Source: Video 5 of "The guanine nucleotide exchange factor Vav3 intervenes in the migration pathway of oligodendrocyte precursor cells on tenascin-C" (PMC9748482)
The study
The authors grow oligospheres, floating clusters of OPCs, from the cortex of embryonic (E13.5-15.5) Vav3 wild-type and Vav3 knockout mice. They plate whole spheres on different substrates (poly-D-lysine as control, laminin-1, laminin-2, tenascin-C, tenascin-R) and film them to test whether Vav3 and the substrate affect cell behaviour.

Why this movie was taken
It is the example of a wild-type sphere on laminin-2; the label in the frames reads "Vav3+/+ on Ln2". One panel, one position in a well, grey-scale transmitted light (looks like phase contrast, not stated), no fluorescent marker. The bright round cluster in the first frame is the plated oligosphere. No inhibitor is mentioned for this movie. The methods give one image every 8 min for 24 h at 37°C, but the file has only 129 frames, so its exact time span is unsure. No clock or scale bar is visible in the frames supplied.

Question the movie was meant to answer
How do the cells of a wild-type oligosphere behave on laminin-2 over time, and do their positions, speed and spread change?

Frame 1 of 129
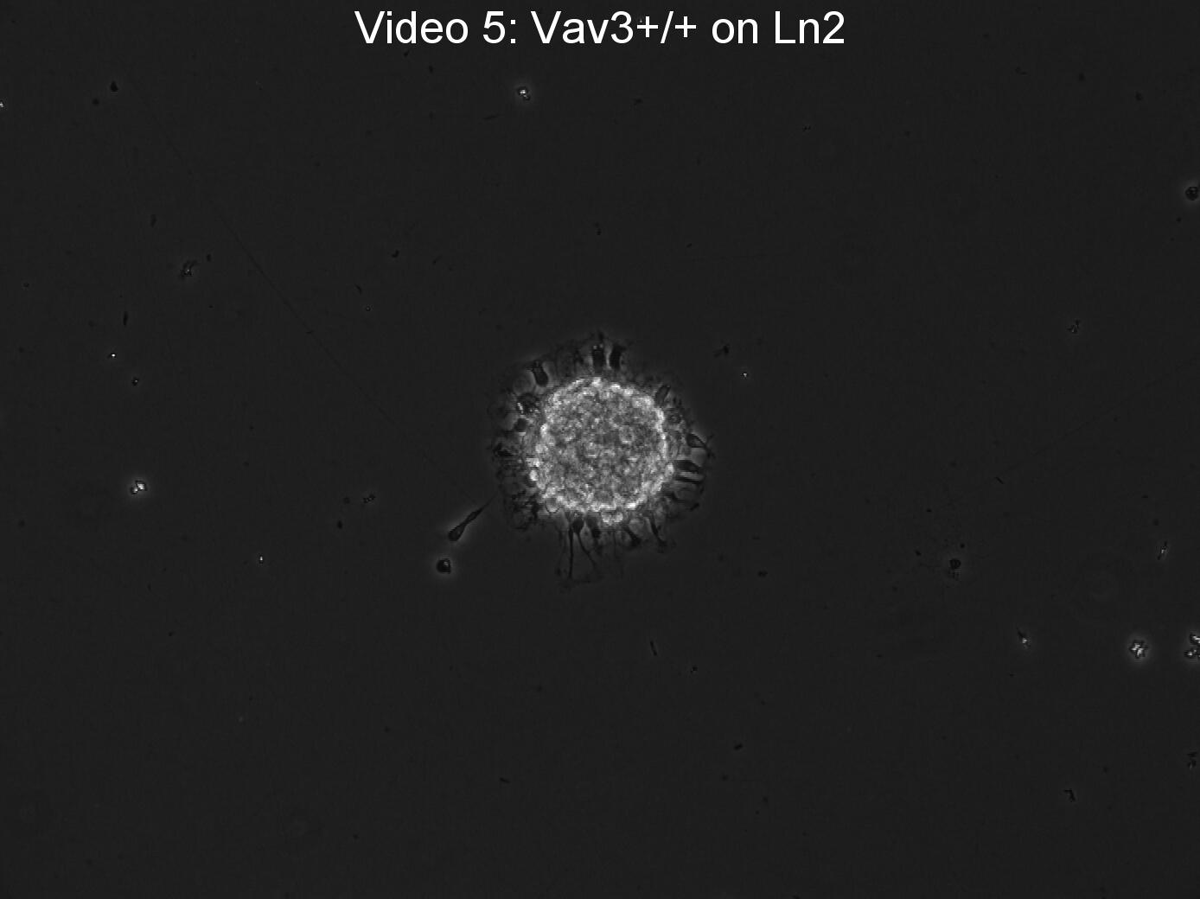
An oligosphere is a ball of oligodendrocyte precursors, held together by cell-cell contacts, that can disperse once it meets a surface its cells can grip. Laminin-2 is such a surface: in other work, oligodendrocyte-lineage cells bind it through α6β1 integrin and dystroglycan (PMC9488109), and a fragment of it promotes precursor attachment, through integrin β1, and migration (PMC6934537). Vav3 can switch on Rho-family GTPases by loading them with GTP (PMC8882586), probably helping actin push out the leading process and balance protrusion against adhesion and contraction. This sphere still has Vav3, so it shows the wild-type response against which the knockout can be compared: how far, how fast and in what pattern the cells leave.

The sphere has already attached and begun to empty at its edge. Its core remains a compact, multilayered mass of rounded cells, bright because it is thick, while a ring of flatter, darker cells has spread onto the laminin all around it. Many of these cells point radially outward, and a few send long, thin processes well ahead of their bodies, as expected if crowding or contact with neighbours biases movement outward. Beyond the ring, one elongated cell points a long process toward the sphere; a still frame cannot say whether that process leads or trails. The rounded cell beside it could be an emigrant or a loose cell from plating. Most of the surrounding laminin is still unoccupied.

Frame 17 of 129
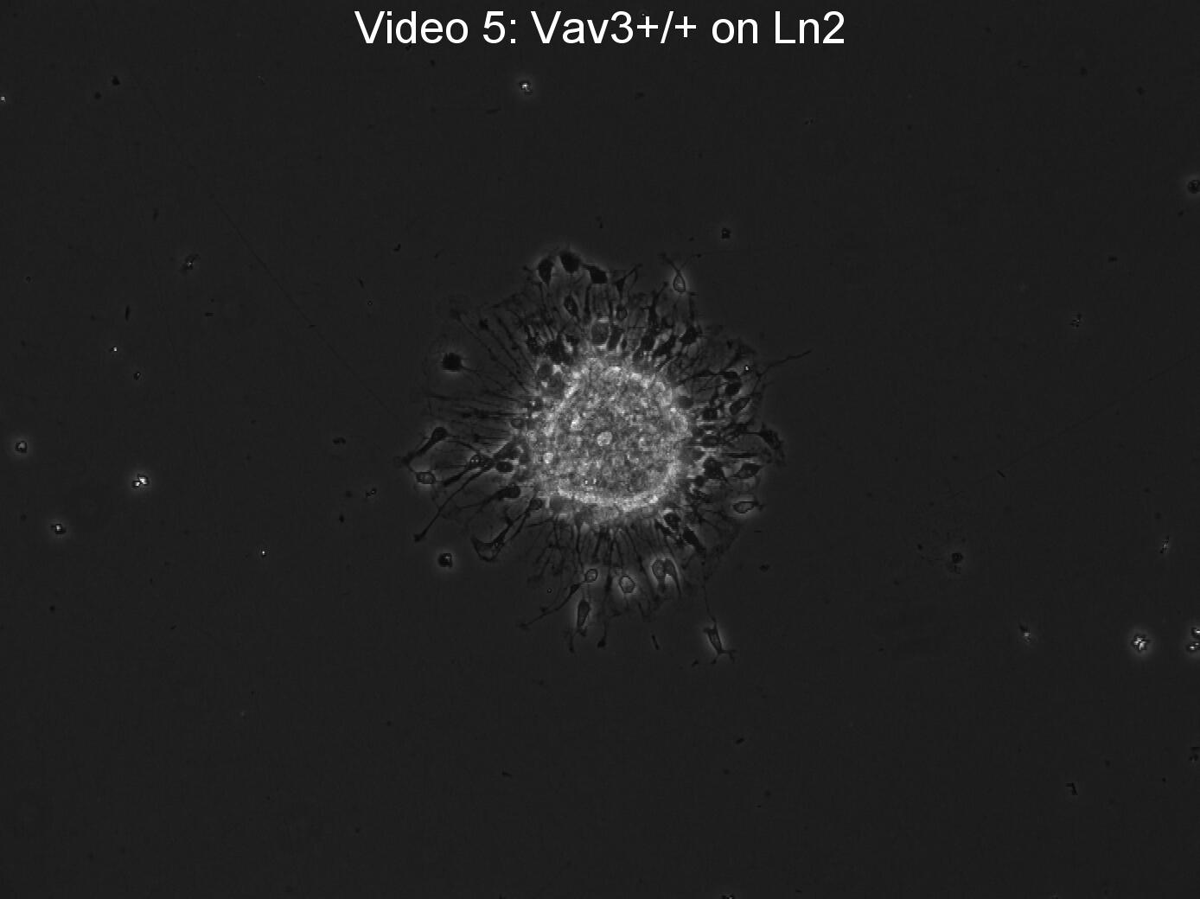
Precursors are pouring out of the sphere in every direction, and the occupied zone has grown from a narrow fringe to a broad corona, reaching roughly half as far again from the centre. Cell bodies have moved out along with the processes, so this is migration as well as process extension. Most cells stay elongated and radial, with thin processes probing ahead, probably driven by actin assembly at laminin-bound adhesions while actomyosin pulls the body forward. Long fibres still linking many of them to the core may be their own trailing processes or those of neighbours.

The core has not shrunk despite this loss. It is slightly broader, by about 15%, and its rim less sharp, so the mass is probably flattening as lower and outer cells gain traction.

The isolated elongated cell first approached the corona, so its inward process was leading; a cell there, probably the same one, then turned outward. Its rounded neighbour has barely moved, arguing against active emigration.

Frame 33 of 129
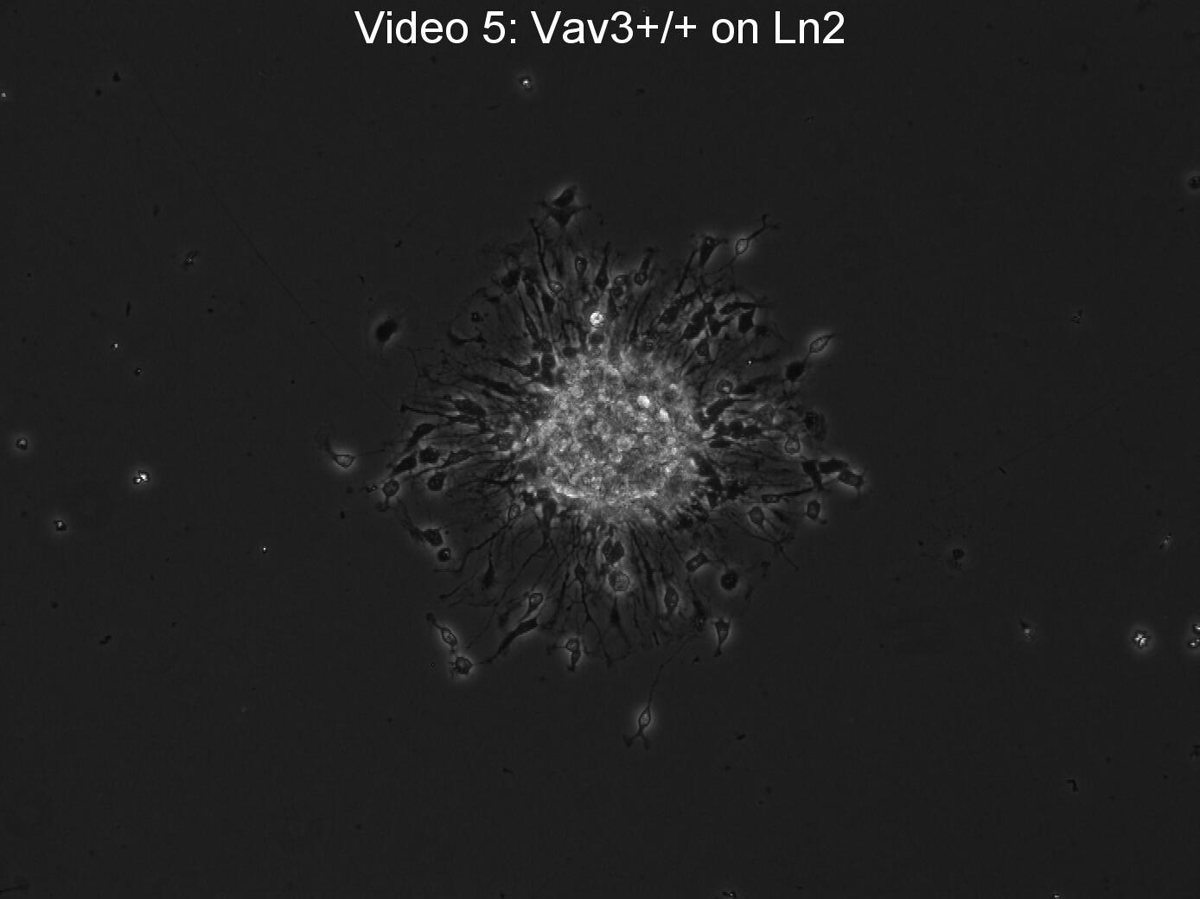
The precursors keep emptying onto the laminin, but the migration front is slowing: the corona reaches only about a fifth farther from the sphere's centre, a gain about two-thirds of that over the previous equal interval. Leading cells do not advance steadily. One bipolar cell broke out early, then hovered just beyond the corona with its processes still probing, while another travelled clear of the front late in the interval, dragging a long, thin process. Such pausing probably reflects cycles of protrusion, adhesion and release, plus weaker outward guidance once neighbours are left behind.

Behind the front, bodies are spaced through the corona among radial fibres, which later cells may use as tracks. The core has kept much the same width, but its sharp rim has broken up, as expected if its margin is loosening and flattening. A very bright, rounded cell now within the corona could be preparing to divide or dying; this frame cannot distinguish them. The originally isolated rounded cell has still not moved, though the corona has reached it.

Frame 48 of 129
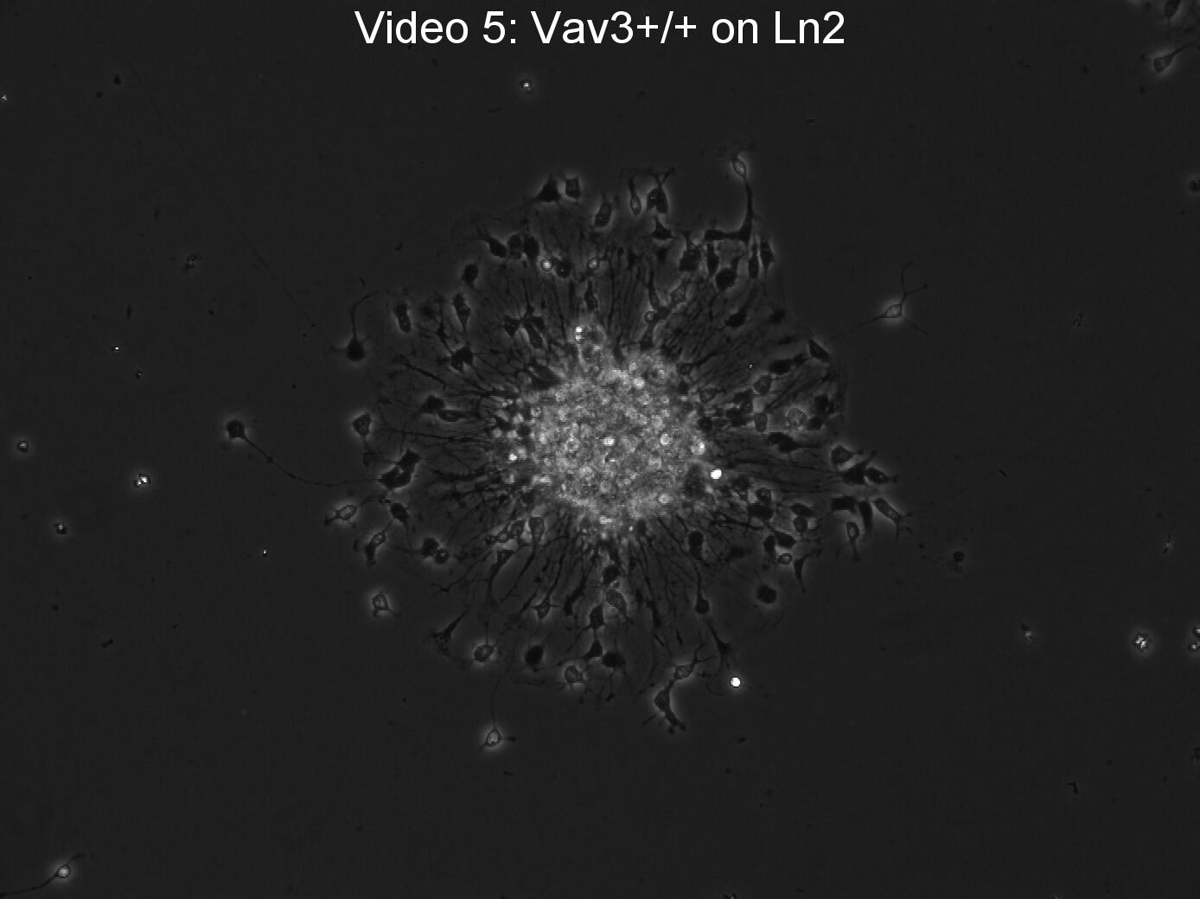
The precursors continue to disperse, but the collective front gains a little less again, roughly a sixth in reach. Cell bodies now concentrate in the outer corona, leaving many radial fibres nearer the core, so departures probably no longer refill the inner zone at the same rate. The core is still about the same width, with individual rounded cells easier to resolve, consistent with thinning.

Single cells can outrun the front. One first reached out with a long process, paused, then shifted its body after it. Another broke away quickly, trailing a thin process back to the corona. An earlier breakout cell instead apparently turned back and was overtaken, so outward bias is weak in open space. Cells entering at the field's corners probably come from other spheres.

The bright rounded cell has broken into small bright bodies, favouring death over division. At the lower edge, a leading bipolar precursor abruptly rounded into a smooth, very bright sphere; it could be dividing, detaching or dying. The isolated rounded cell has hardly moved although a motile neighbour pressed against it, so I see no sign that it migrates.

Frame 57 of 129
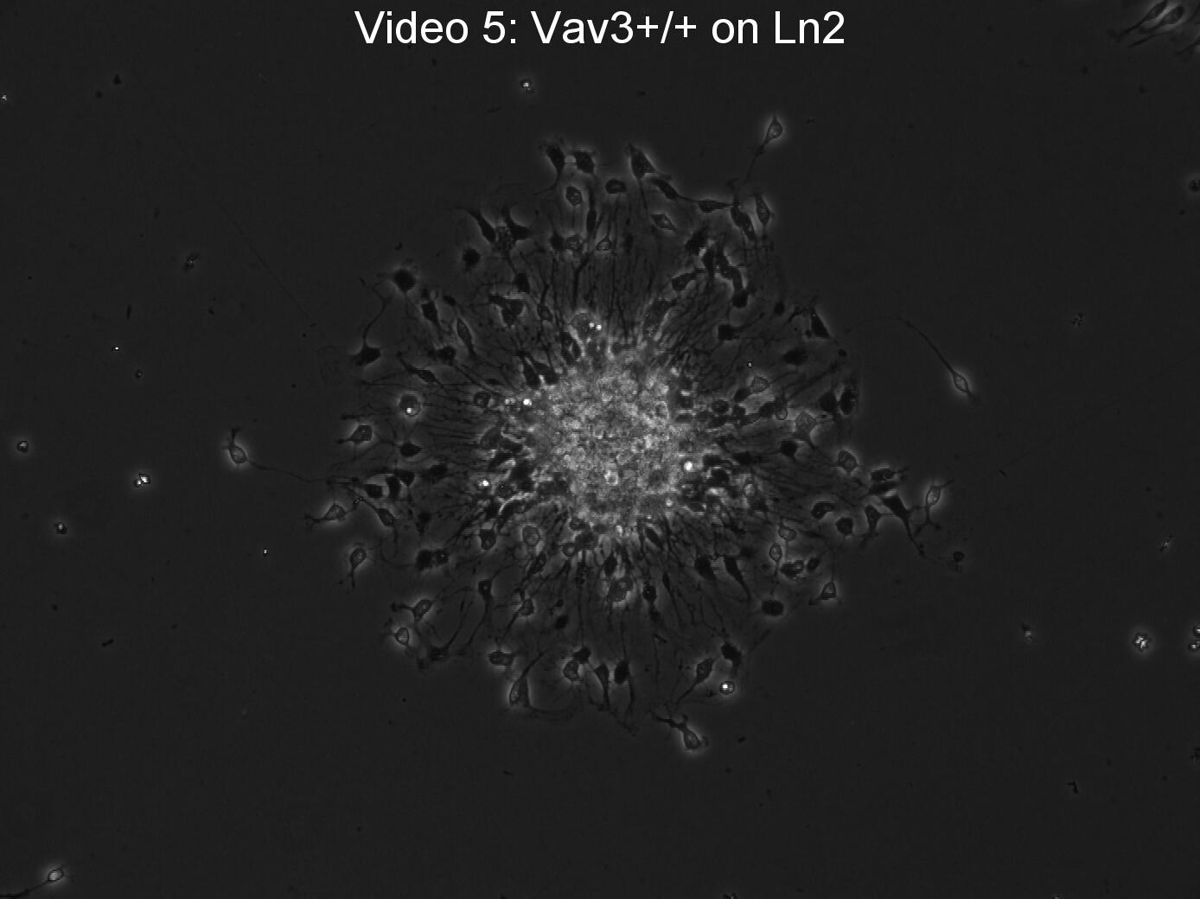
The sphere is now giving up cells from its core margin while the collective front creeps outward by only about a twentieth in this shorter interval. Dark, flattened bodies and short processes have broken up the bright rim, most clearly along the two flanks, as rounded cells there probably gain laminin contact and loosen from their neighbours. Fresh bodies are thus reoccupying the zone beside the core, so I would withdraw my suggestion that departures no longer refill it.

Beyond the front, migration is saltatory. One escaped precursor sat almost still with several processes, then became bipolar, ran farther out and slowed again, leaving a long, curved trailing process. That sequence suggests that one process won out and the cell polarised, perhaps through local Rac activation, which this movie cannot show. Another outlier hardly advanced, still linked to the corona by a thin process, and one below the sphere rejoined it.

The bright sphere at the lower edge stayed unsplit, then faded to a pale, round remnant holding one condensed bright body, which favours death. In the flank corona, a slim cell pressed against a rounded neighbour flared bright and condensed the same way; its bright body then stayed on or in that neighbour, so engulfment is possible.

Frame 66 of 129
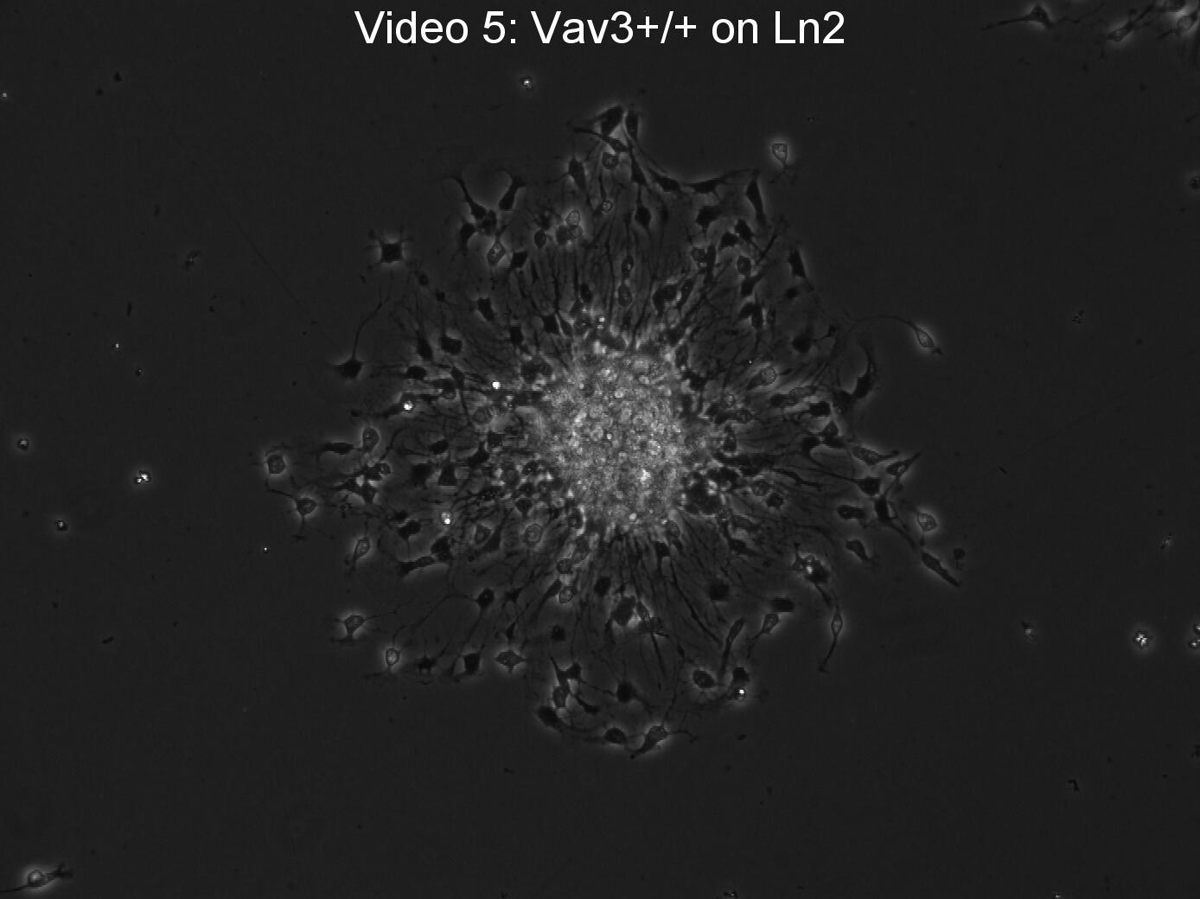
The collective front still creeps outward at about the same pace, by roughly a twentieth in reach, but cells beyond it are reversing. The precursor that had run farthest returned toward the corona along its curved trailing process, paused near the edge, then turned outward again late in the interval. Two other outliers also drew back, one being reached by the corona. Persistent contact through the trailing process may let a cell switch its dominant front; tension in that process could also help pull it back, though this movie cannot separate the two. Reach therefore underestimates how much single cells move.

One cell in the flank corona rounded up, brightened and split into two equal halves, and by the next frame two dark, flattened cells lay in its place, so it divided; proliferation adds cells alongside emigration.

The core is slightly narrower at its flanks, with flattened bodies replacing the bright margin, consistent with loss of its outer cells. On the flank opposite the division, small bright bodies drift steadily outward, as expected if migrating cells carry debris on or inside them.

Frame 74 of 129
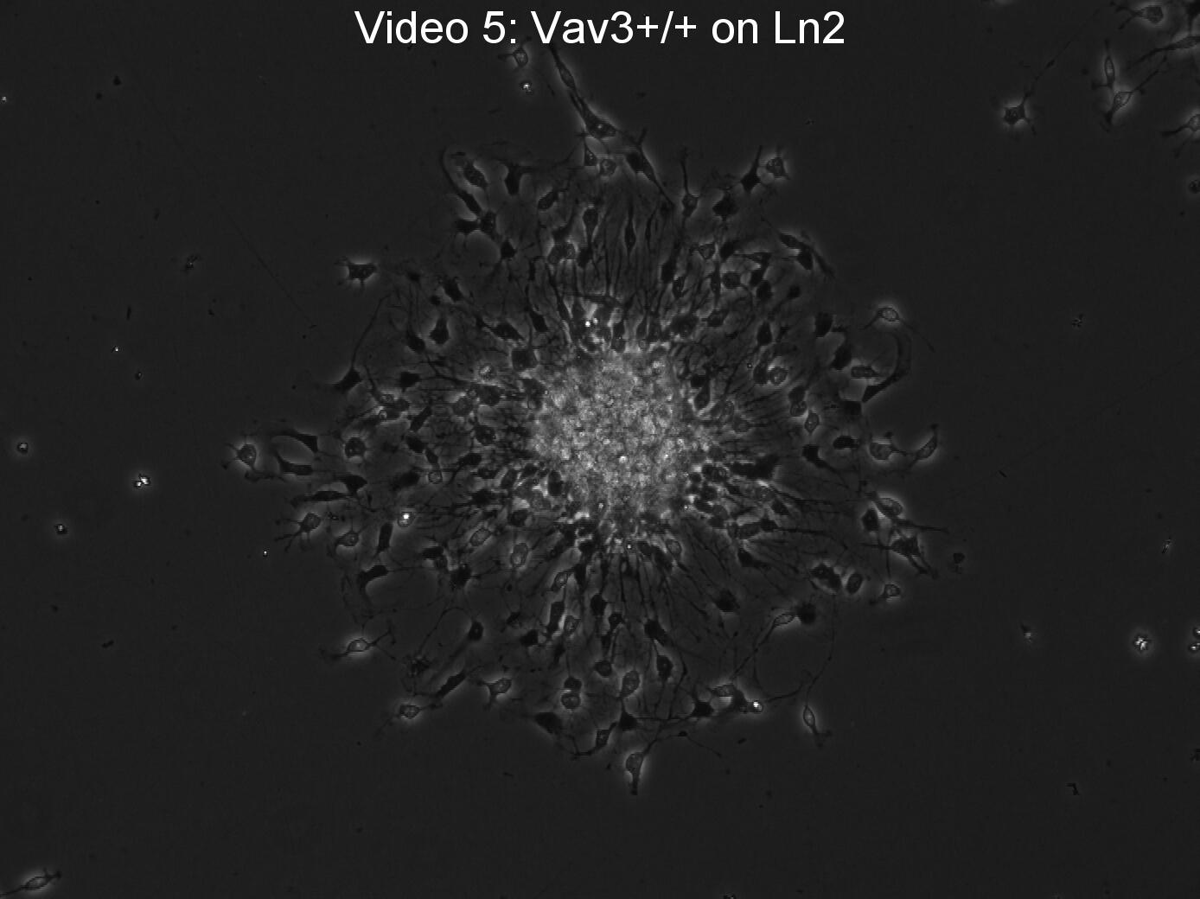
The wild-type sphere is still releasing precursors, and its collective front keeps creeping outward at about the same slow pace, gaining another twentieth in reach, while a few cells run well ahead of it. At the top of the corona, a long process pushed into open laminin first, then a stretched cell body followed it, with another cell now farther out. That order fits protrusion leading and contraction bringing up the body. Below the sphere, another bipolar cell advanced, leaving a long, curved process. Other outliers gained little or reversed: the repeatedly turning one moved out again, then drew back, and the outermost cell on the lower flank rejoined the edge.

Loosening of the core margin now extends to its upper and lower sides, where flattened bodies break up the bright rim. The core is otherwise about the same size, so continued thinning is likely but not measurable here.

Cells entering at one corner now advance toward this sphere, trailing processes back, which supports emigration from a neighbouring sphere. They have not met this corona, so contact with them cannot account for its slow pace.

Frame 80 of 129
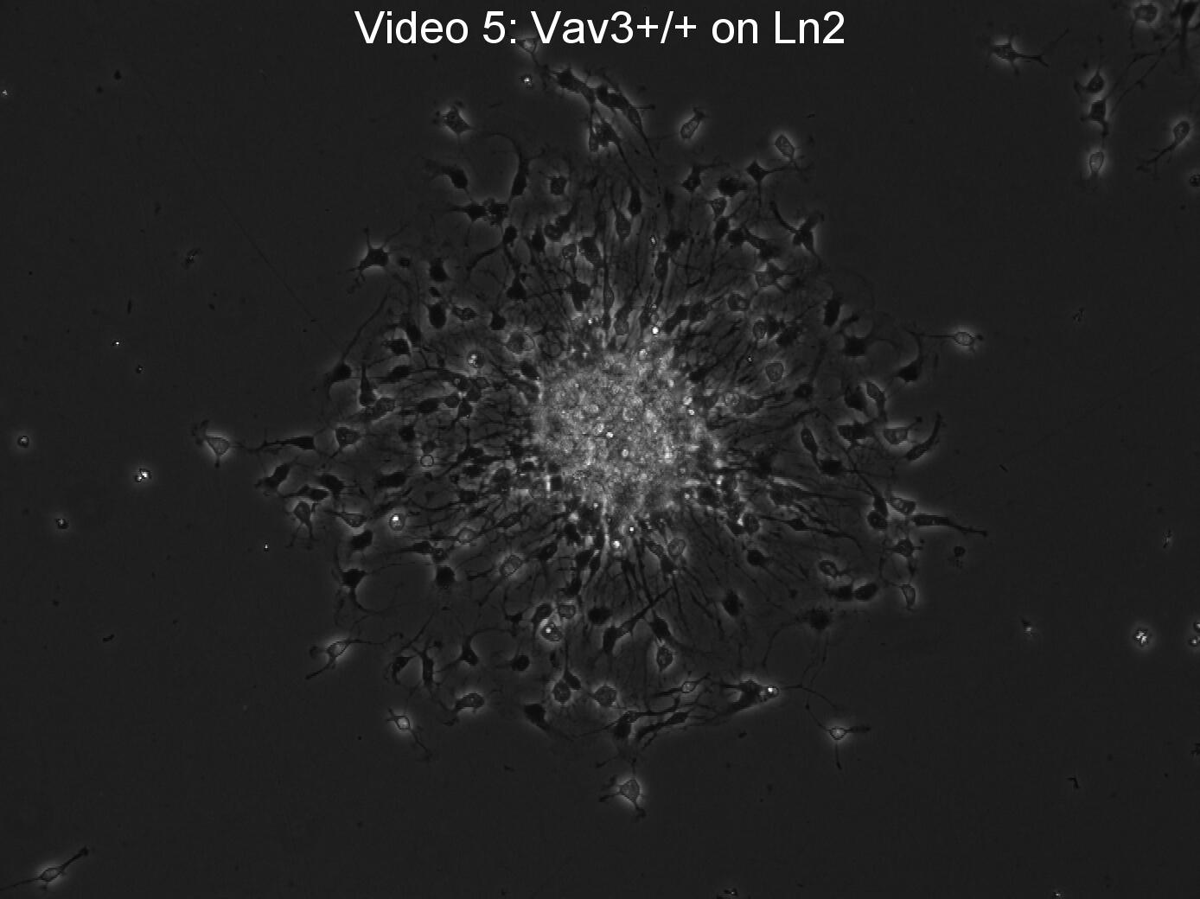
The precursors keep dispersing mainly as individuals: several detach around the rim, but the corona's overall reach grows only slightly. Their timing differs. The cell on one flank that earlier alternated between advance and retreat now moves steadily outward with a process trailing behind. The outermost cell on the opposite flank made a quick step early, then hovered. Two cells left the upper rim, one mostly late. Such unsynchronised moves suggest that each cell's own polarity and adhesion cycle now sets its pace more than crowding.

At the lower rim, several cells lie lengthwise along the edge rather than radially, probably guided by neighbours' bodies and processes.

A rounded cell in the lower corona acquired a bright body late on; it may be engulfing or carrying debris, or dying. Another cell rounded up on the flank and then lost its halo, but I see no clear division.

The core has hardly changed in size. Among the corner cells, most advance but the foremost turned aside, so their approach is less directed than I implied.

